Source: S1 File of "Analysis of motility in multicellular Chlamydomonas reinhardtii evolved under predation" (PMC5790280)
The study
The authors take strains of the green alga Chlamydomonas reinhardtii, normally unicellular with two flagella and an eyespot, that were evolved for 50 weeks (about 300 generations) with the predator Paramecium tetraurelia and now form multicellular clusters. Earlier work described these clusters as cells held together within the parental cell wall after division. The authors compare movement in response to light in multicellular and unicellular strains, and look at live colonies by microscopy.

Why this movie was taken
It belongs to the microscopy part, which looks at colony structure and at movement in living colonies. Live algae were viewed by transmitted light on a Zeiss Axio Vert.A1 inverted microscope at 80x with a colour camera. No stains, fixing agents or fluorescent markers were used, so the colours are those of the unstained sample. Single panel. The strain in this movie, the frame interval and the scale are not stated, and no clock or scale bar is visible in the first and last frames.

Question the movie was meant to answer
What movement, if any, is there of the flagella, of individual cells within a colony, and of the colony as a whole?

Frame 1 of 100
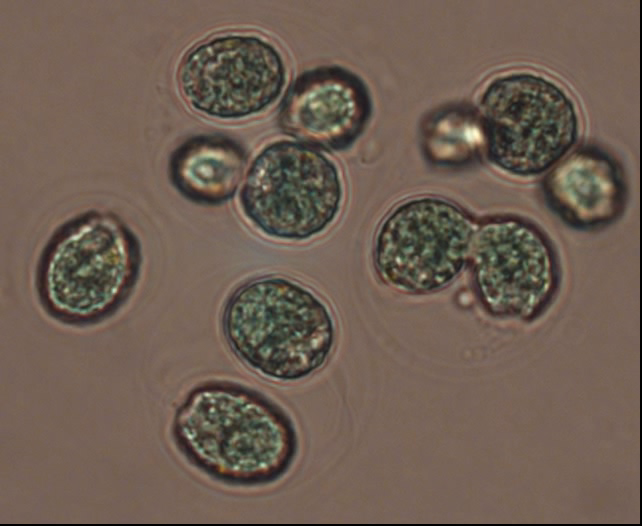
These Chlamydomonas cells each carry a large chloroplast, an eyespot that shades a photoreceptor, and normally two anterior flagella. In unicellular swimmers, the flagella beat in a breaststroke that pulls the cell forward, and the eyespot helps steer it relative to light. Chlamydomonas divides by multiple fission inside the mother wall, and daughters normally escape once enzymes digest that wall. In the predator-evolved clusters, earlier work indicates that daughters stay within it. Retained cells could still beat, but without coordination, or with walls blocking their strokes, the group might turn or jiggle rather than swim. The movie tests which of these motions persist.

Here about a dozen cells lie in loose groups at different depths, several touching and one pair closely joined, either just divided or simply pressed together. Faint, wide outlines around the pair and some other cells are probably expanded parental walls or matrix, which would hold together even cells that do not touch. Granular green chloroplast fills the cells, and small orange spots at the margins of a few are probably eyespots. The notched end of the lowest cell may be its flagellar pole. From the margin of its rounder neighbour, two fine curved lines run out nearly a cell's width, about as expected for a pair of flagella, although the cell's bright rim hides their bases. One still frame cannot show whether they are beating.

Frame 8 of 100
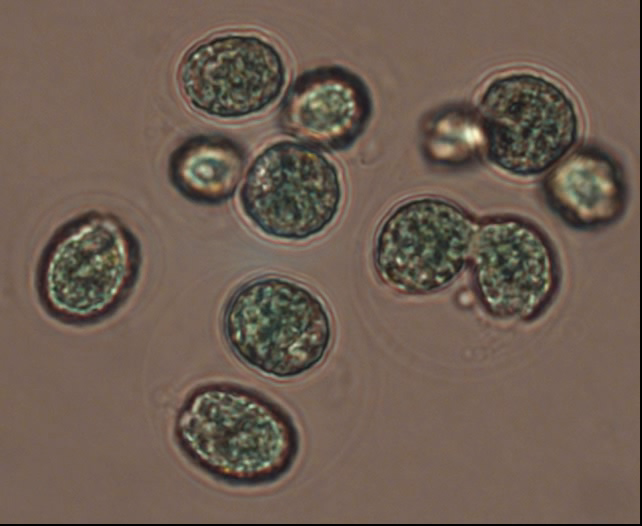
The two lower cells are moving separately while most of the colony stays in place, so at least some cells here can still generate force. The rounder one is turning on the spot: its granular chloroplast pattern rearranges, mostly in the last few frames, the orange spot at its upper edge, probably the eyespot, goes out of view, and its outline becomes smaller and rounder, so it is probably tipping toward the viewer. The lowest cell shifts slightly, away from its notched end. The oval cell at the colony's edge swings about four degrees toward the colony and back. Most other cells keep their positions and sharpness, which argues against stage drift or refocusing.

A faint, wide outline now seems to enclose the lower two cells, consistent with a retained parental wall or matrix that lets them turn but not leave. Two fine lines from the rounder cell's margin are the likeliest motor: through most of the interval they cross, separate and curl into a loop at the far end, then blur out of focus in the last frame. That fits a pair of flagella swinging away as the cell tips. Fainter wisps appear near the notch of the lowest cell. No stroke can be followed, and the colony itself does not travel.

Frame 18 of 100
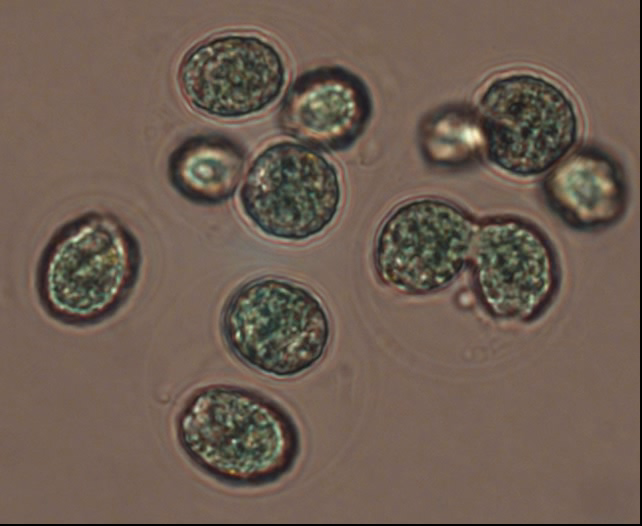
The lower two cells are still moving within their shared envelope, but by small turns rather than travel, as expected if they are held there. The lowest cell keeps its place while its chloroplast texture rearranges, most clearly near the end of the interval, when its notch also becomes less distinct, so it is probably rolling slightly. The rounder cell turns less than before; mainly the bright streaks at its lower edge shift.

The case for flagella is stronger now. A thin, curved wisp beside the notch changes shape repeatedly. Beside the rounder cell two dark points appear first, then two lines that leave the cell's margin and close into a narrow loop with a dark tip, then blurred traces. Two lines bending together are what a flagellar pair should look like, although neither base is visible and the beat is probably undersampled. The oval edge cell is active too: it swings about six degrees toward upright and then back, with no flagellum visible on it. A faint loop also comes and goes below the upper group. The joined pair holds its position, and none of these movements propels the colony.

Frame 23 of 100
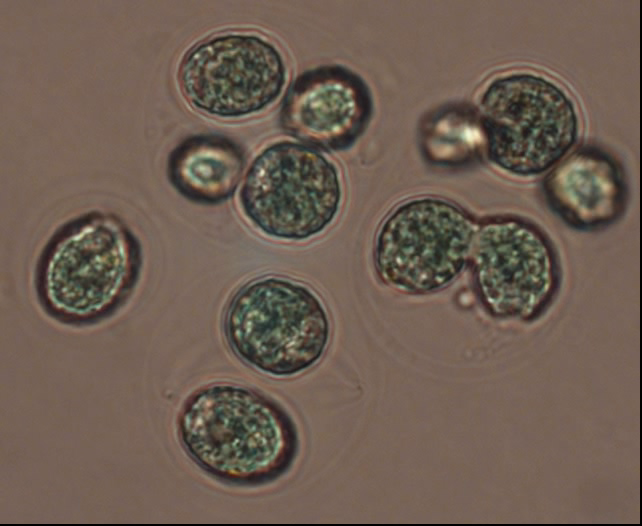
The two lower cells keep turning slightly in place, still without leaving their shared envelope. In the rounder cell, the bright streaks near the lower edge break up and a paler patch becomes clearer beside them, so a slightly different part of the chloroplast and cytoplasm is probably coming into view. The lowest cell develops a darker central patch about midway through the interval, while the orange spot stays on its lower margin. That limits any roll to a small angle.

Thin lines now run from the rounder cell's margin and from between the two cells to meet in a narrow V or hook, which stops short of the envelope by about a third of a cell's width. This could be the rounder cell's two flagella crossing at their tips, or one bent back on itself; it is not pressed against the wall. The wisp beside the notch alternates between a loop, a longer line and little more than a dot. Bases and full beats remain unresolved. The oval edge cell continues its swing toward the colony and starts back, and a faint loop keeps changing shape below the upper group. The joined pair stays put, and the colony is not propelled.

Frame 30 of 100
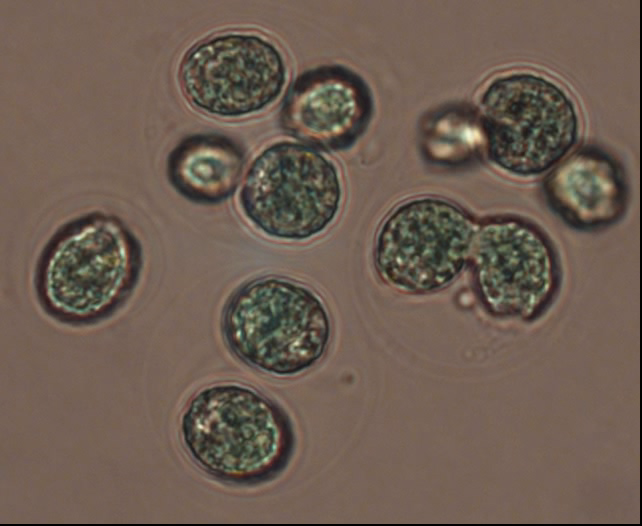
The two lower cells continue to turn within their envelope, and the lowest is now probably tilting as well as rolling. Its dark central patch fades and its outline becomes slightly shorter and rounder by the end, as expected if an oval cell tips partly toward the viewer. The orange spot stays on its lower margin, so the turn remains small. The rounder cell changes mainly in the last frame, when its bright streaks rearrange and a dark diagonal band appears.

The wisp beside the notch goes from a dot to a loop and then disappears, while the V on the opposite side persists for several frames and then gives way to a dark dot. Flagella bending through the focal plane could produce both sequences, with the dot being one seen end-on. Other cells are moving too. The oval edge cell rocks upright and then about eight degrees toward the colony, and the round cell at the bottom of the upper group twitches by a few degrees while a faint loop comes and goes beside it, which may be a flagellum of that cell or of its neighbour. The joined pair stays still, and none of this beating moves the colony.

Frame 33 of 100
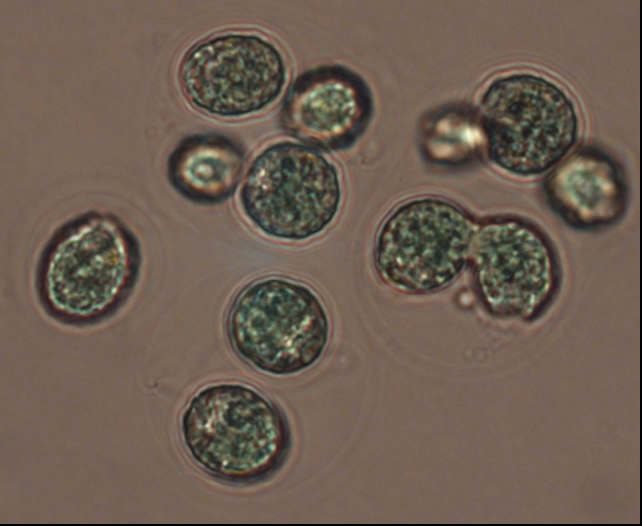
The rounder of the two lower cells makes the clearest turn of this interval, still without travelling. Its dark diagonal band disappears, and the bright streaks near its lower edge regroup farther inward, so the cell surface is probably rolling toward the viewer on that side. Its partner moves less: the dark central patch returns as a curved shape while the orange spot stays on the lower margin, more like a small rocking motion than a steady rotation.

The wisp beside the notch, absent at first, returns as thin lines running from near the lowest cell toward the envelope, then ends in a dark hook there. This fits a flagellum bending where the wall limits its stroke, though its base is still not resolved. On the opposite side the dark dot vanishes within one frame and a faint rounded trace appears nearby, which slightly favours a flagellum moving through focus over a particle. The oval edge cell rocks about five degrees back toward upright, while the joined pair stays put.

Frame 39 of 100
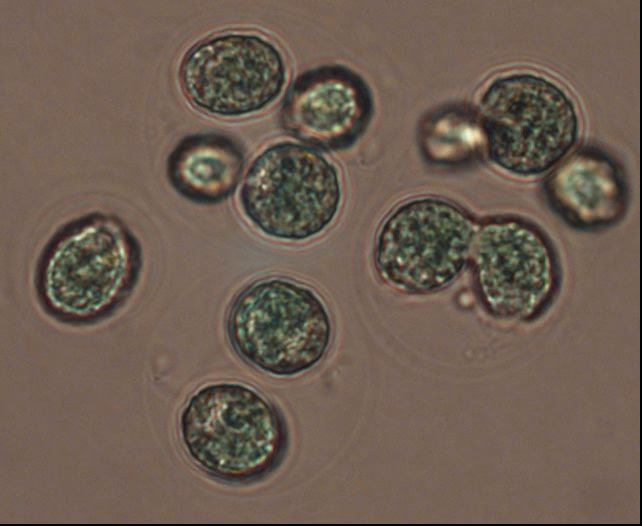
The two lower cells are rocking in place rather than rolling steadily, as expected if flagella keep pushing but the shared envelope returns or blocks each movement. In the rounder cell, the bright streaks spread toward the lower edge about midway, regroup into a diagonal band, then break up again at the end. That reversal suggests the roll inferred in the previous note was one phase of a back-and-forth motion. The lowest cell changes less: its curved dark patch becomes more compact, while the orange spot keeps its place.

The wisp beside the notch opens into a broad loop, tightens to a hook and ends as a small loop with a dark point, always near the same stretch of envelope. Opposite, a smudge becomes a line, then a hook beside the rounder cell. Repeated bending on both sides strengthens the case for flagella over a loose particle, probably one set per cell. The oval edge cell finishes its swing to upright and then leans about eight degrees toward the colony, so three cells are now rocking at once, each on its own schedule. The joined pair stays put and the colony still does not travel.

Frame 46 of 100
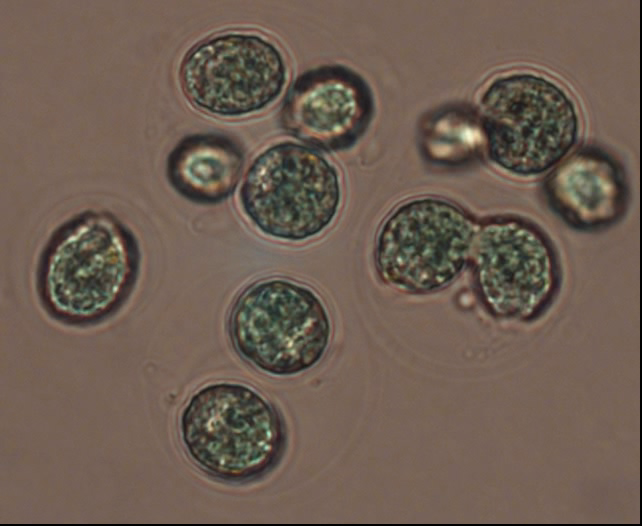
The oval cell at the colony's edge, in its own faint envelope, keeps rocking. It swings eight to nine degrees toward upright while its front end, probably the flagellar pole, becomes better defined, and an orange spot on the flank facing the colony, probably its eyespot, grows clearer. No flagellum is visible on it, so the motor is inferred. Repeated swings in both directions about one spot fit a cell driven by its own flagella but held in a small chamber, better than a push from a neighbour, which it does not touch.

The lower pair keeps rocking. The rounder cell's bright streaks gather again into a diagonal band over the second half, while the lowest cell barely changes, its curved dark patch keeping its shape. Beside the notch, the wisp shortens, vanishes for several frames, then returns as a loop with a dark point, while a line opposite contracts to a dot. That fits flagella passing through focus. A faint loop also reappears below the upper group, where the round cell again turns by a couple of degrees.

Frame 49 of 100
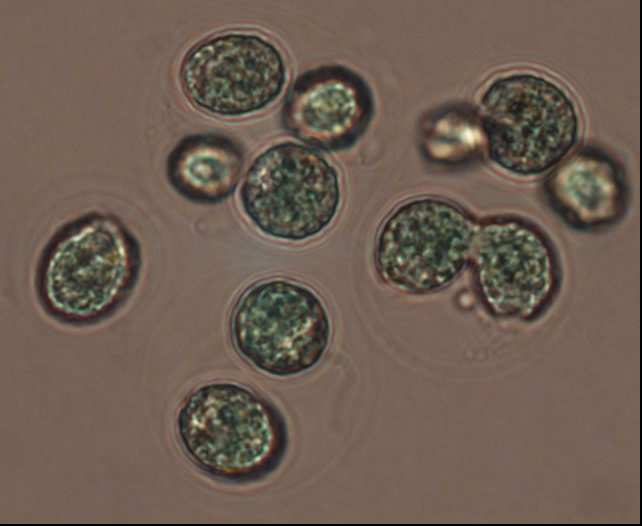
The lowest cell is tipping back and edging toward its notched end, the direction a flagellar breaststroke would pull it if this is the anterior pole. Its outline lengthens into an oval in the last two frames, reversing the foreshortening noted earlier. The dark defocused rim thickens at the opposite end, and the curved central patch breaks up, so tilt probably accounts for part of the apparent shift. The cell stays inside the shared envelope.

As it moves, the wisp beside the notch draws in to a dark hook, then disappears. On the opposite side, a dot is replaced by a long curved line that leaves the rounder cell's margin, bends over and runs back toward the space beside the lowest cell, well inside the envelope. With the paired lines in the opening frames, this is among the clearest flagellum-like profiles so far, and its start at the rounder cell makes that cell the likely owner. The rounder cell itself barely turns. The oval edge cell leans about six degrees back toward the colony, mainly in the last two frames, continuing its rocking. The colony does not travel.

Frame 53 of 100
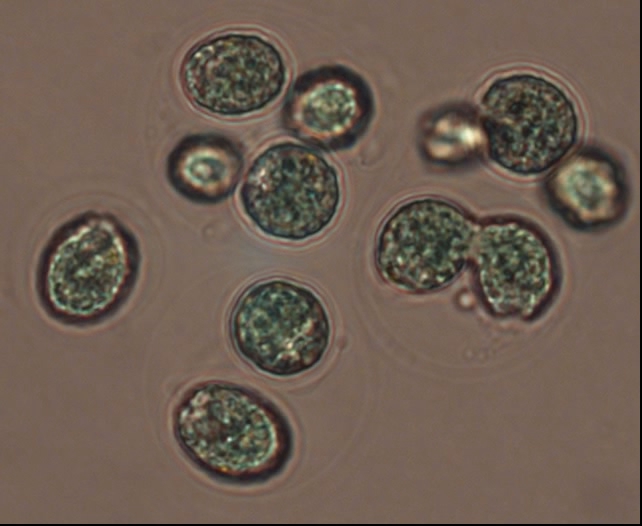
The lowest cell keeps tipping until its long axis lies nearly in the plane of view. Its outline extends at both ends rather than shifting one way, so tilt explains more of the apparent advance toward the notched end than I allowed in the last note. Pale spots gather near that end, with a browner, less green patch behind them. These are probably clear cytoplasm, perhaps with contractile vacuoles, at the open mouth of the cup-shaped chloroplast, which supports this end as the flagellar pole. No vacuole cycle can be followed.

Across the envelope, the long curved line fades, a dark dot appears beside the rounder cell, and the interval ends with a blurred spot and a short arc, consistent with a flagellum moving through focus. The rounder cell barely turns. The oval edge cell rocks slightly upright again as its orange spot sharpens. A faint loop below the upper group shrinks to a dot, but the colony does not travel.

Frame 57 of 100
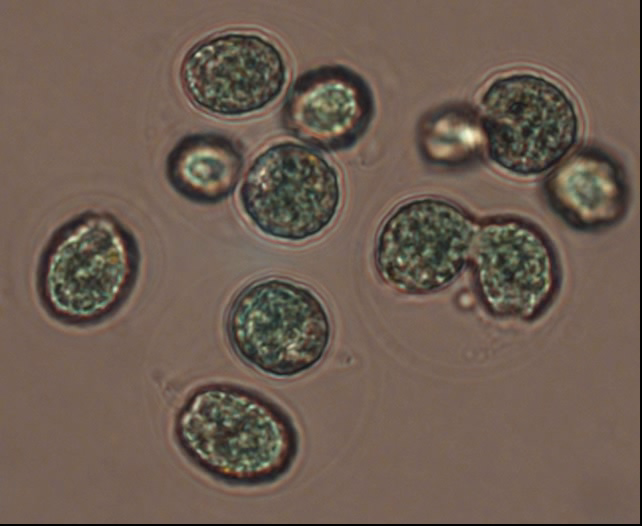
The lowest cell has stopped tipping and now slides very slightly back from its notched end, as if its flagella were pushing off the envelope rather than pulling it forward. That motor is a guess, since the shift is small and some residual roll is likely: the brownish patch behind the notch breaks into granular chloroplast while the orange spot keeps its place. The notch sharpens between two pale streaks, and the wisp returns directly in front of it, growing from a trace into a tangled line reaching toward the envelope. This alignment is the best evidence so far that the wisp is this cell's flagella, though no base is resolved.

The rounder cell rolls a little, mostly early in the interval. A rounded brownish patch comes into view on the side facing the dark dot, which sharpens and then breaks into specks farther out. The dot may be that cell's flagellum, seen partly end-on. The other cells stay put, and the colony does not travel.

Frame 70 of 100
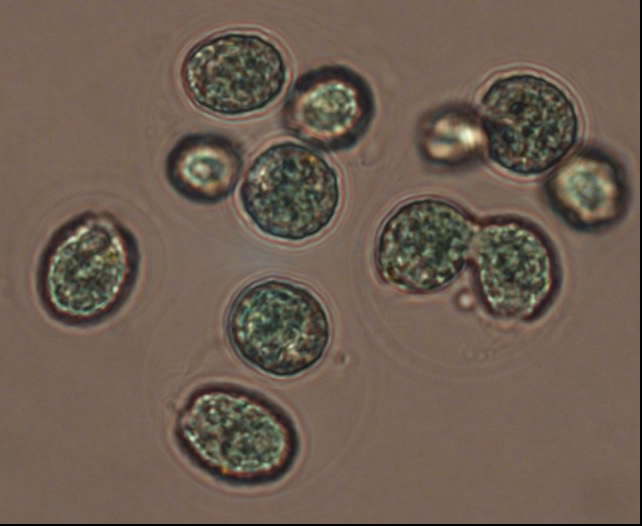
The lowest cell is almost stationary, yet the wisp at its notched end stays active, so its flagella are probably still bending without turning the body much. The wisp shortens from a line to a loop and then to two dark points beside the notch, which could be two flagella crossing the focal plane, or one crossing it twice. Late in the interval a hook remains at the notch while a faint line runs back above the cell toward its rounder neighbour. This links the wisp more closely to the notch, though the attachment is still not resolved. A dark patch reforms in the chloroplast, consistent with a slight roll.

The oval edge cell makes one more slow swing, leaning about five degrees toward the colony and returning. It probably rolls a little as well: a rounded, brownish area becomes clearer just behind its front end, probably cytoplasm near the chloroplast's mouth, and its orange spot stays on the same flank. The rounder cell's streaks regroup only slightly, while the specks beside it give way to a single dot. The colony does not travel.

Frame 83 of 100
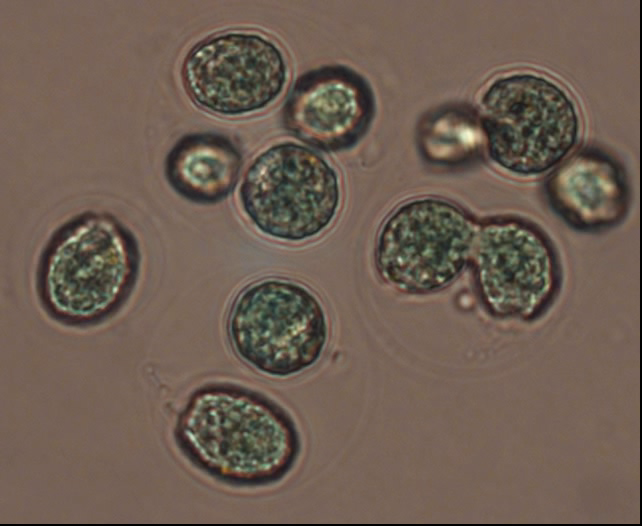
The lowest cell now gives its best view yet of a flagellum reaching from its notched end, even though its body hardly moves. For most of the interval a small hook stays at the notch while a faint line runs back toward the rounder neighbour. A short segment then appears between the two cells, and by the end a beaded line extends forward from the hook, ending in a small loop near the envelope. A flagellum swinging from a backward to a forward position would fit, with the beading probably being bends passing through focus. The base is still blurred, and too few positions are caught to follow a stroke.

The rounder cell rolls gradually, its bright streaks moving inward from the lower edge into a diagonal band, while the dot beside it changes to a hook and then a short dark mark. The oval edge cell, upright at first, leans about eight degrees toward the colony late in the interval and then swings back within a few frames. The joined pair does not turn. The colony stays put, so these movements still produce no net propulsion.

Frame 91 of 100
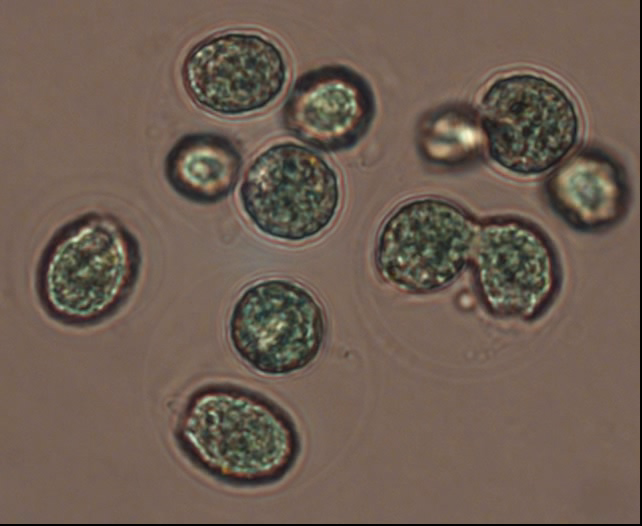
The rounder lower cell makes its most sustained roll so far, turning one way in place instead of rocking. Its bright streaks, which had gathered into a diagonal band, keep moving across the cell's face, past the centre toward the side facing the oval edge cell, while new texture comes in at the opposite margin. Its outline is at its smallest and roundest midway, so the cell is probably seen nearly end-on there. The drift is gradual and does not reverse here, so my earlier picture of pure back-and-forth motion was too narrow: the envelope seems to block travel but allow this cell to rotate. On the side it is turning from, the dark mark passes through a dot, a loop and a short line before ending as a dot farther out, probably a flagellum providing the torque, though no base is visible.

The lowest cell hardly moves as its forward line collapses to a dot and then a small hook at the notch. The oval edge cell stays upright for most of the interval, then swings about five degrees toward the colony in the last few frames. A faint loop changes shape below the upper group, whose cells scarcely turn. The colony does not travel.

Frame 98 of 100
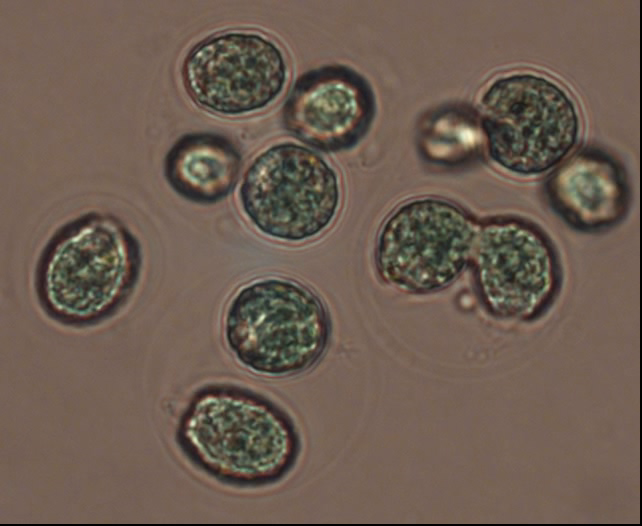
The rounder lower cell continues its one-way turn and now appears to be tipping too, still held inside the shared envelope. Its bright streaks move from the middle of the face toward the margin nearer the oval edge cell, a clear pinkish patch emerges there, and the outline widens into a slight oval. A cell first seen nearly end-on would change this way as its long axis swings toward the plane of view. The patch is probably clear cytoplasm at the chloroplast's mouth, near the flagellar pole, or seen through a cleft in the chloroplast's side, since other work shows the chloroplast to be open along one flank (PMC11698768). If it marks the pole, the bending lines on the opposite side, which fork and end as a faint cross, would have to be flagella swept back around the body or belong to another cell, so my last note's link to torque is less secure. A side cleft would remove that conflict.

The lowest cell rolls slightly: the dark ring near its notch fades and the wisp becomes a small tangle. The loop below the upper group stays active, while the joined pair remains still. The colony does not travel.

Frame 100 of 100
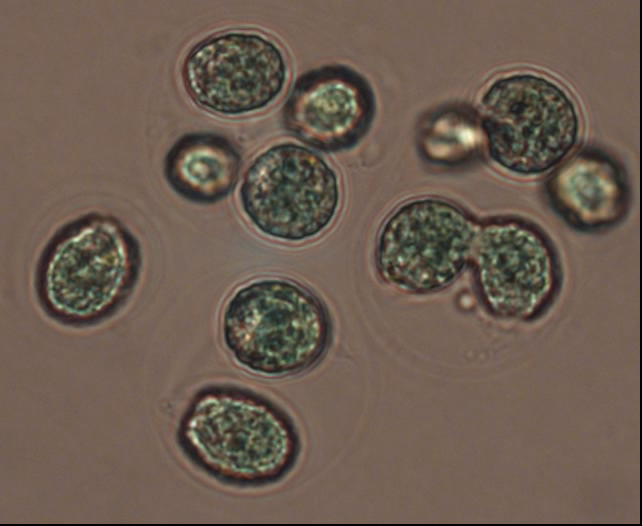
The rounder lower cell keeps tipping its long axis toward the plane of view, still confined by the shared envelope. Its outline extends slightly at both ends, and the dark rim thickens on the side away from the oval edge cell, as that end leaves focus. The pinkish patch opens into a pale, speckled wedge bordered by green chloroplast, which strengthens the reading of clear cytoplasm in the chloroplast's opening. On the opposite side the faint cross becomes a dot and then a short line, probably a flagellum passing through focus. The same stretch of this cell's margin bore the paired lines in the opening frames, so it is the likelier owner, but the base is still hidden.

The lowest cell is still, with only small changes in the wisp at its notch, and the other cells hold their places. Over the whole movie, a few cells rock or rotate, the oval edge cell repeatedly, probably driven by flagella beating inside the envelopes, while the cells of the upper group creep slightly apart and the colony goes nowhere. Confinement and uncoordinated beating could both explain that; this movie cannot separate them.

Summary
These Chlamydomonas cells sit in at least four faint, round envelopes, probably retained parental walls or matrix, so the force a cell generates turns it without carrying it away. All times are frame numbers, because the interval is unknown. The lower pair is the most active. Its rounder cell turned by frame 8, rocked around frames 33–46 and back again near 57, then rolled mainly one way during frames 83–100, nearly end-on at 88, exposing a pale wedge that is probably clear cytoplasm in the chloroplast's opening. The lowest cell foreshortened by frame 30, tipped back to a long oval during frames 49–57, then nearly stopped. The oval edge cell rocked all through the movie, swinging about 5–9 degrees and leaning toward the colony near frames 6, 21, 30, 40, 50, 63 and 79. The round cell at the bottom of the upper group twitched by a few degrees, with a net turn of about six degrees by frame 65. Paired lines from the rounder cell's margin (frames 1–7 and 11–14) and wisps at the lowest cell's notch (frames 57–83) are probably flagella. The four upper-group cells also crept apart steadily, two of them by about 7% of a cell's width, too slowly for my interval notes to register. The colony stayed in place.

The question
The movie answers this partly. Individual cells clearly move within the colony: the lower pair shows it best (frames 1, 30, 49, 70 and 100), with repeated rocking in the oval edge cell (frames 16, 30, 36, 40 and 47). Flagellar movement is probable: two lines nearly a cell's width long cross and curl beside the rounder cell (frames 1–7), a single line leaves the same margin (frames 48–51), wisps change shape at the lowest cell's notch (frames 57–83), and a loop flickers below the upper group (frames 14–29 and 84–98). Bases are hidden and no complete beat is resolved. Some shapes last several frames, such as the V in frames 22–28, but with the interval unknown this could be a paused flagellum, a slow one, or chance sampling of a fast beat. The colony neither travels nor rotates as a whole; only slight spreading of the upper group appears, whose cause (settling, flattening or swelling of the envelope) is not shown. Whether walls, uncoordinated beating or attachment to the glass prevents travel cannot be decided, nor can the strain be identified or any speed measured. Other work on related evolved strains reports that the multicellular isolates lack motility (PMC6382799); that fits a colony that stays put although its cells move.

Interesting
First, separate envelopes surround the lower pair, the upper group of four, the edge cell, and the joined pair, perhaps with its right-hand neighbours. The colony may therefore be several retained mother walls stuck together, rather than one. I am fairly sure of the envelopes, less of their origin: in related strains some clusters are held by mother walls and others by matrix, and walls look much darker than matrix (PMC6382799), so such faint outlines could be matrix or thinned wall. Wall labelling, optical sections and lineage movies from a single cell would test this, as would adding the hatching enzyme. That enzyme is carried on flagella of daughter cells still inside the mother wall (cited in PMC11638089), so active flagella in an intact envelope would point to too little enzyme or a resistant envelope.

Second, two confined cells turned differently. The edge cell swung and returned every 9–16 frames, whereas the rounder cell changed from rocking to mainly one-way turning. Its flagella may have shifted their beat, or it may have come free of a contact. The motions are clear; the causes are guesses. High-speed imaging, with flagella removed by a brief acid shock as a control, would help.

Third, the joined pair turned by less than a degree over the whole movie, while the lower pair reoriented repeatedly. Cells still dividing or recently divided may lack working flagella, or close contact may block them. Confidence is low, since one colony is shown. Flagellar staining and following pairs after division would test it.

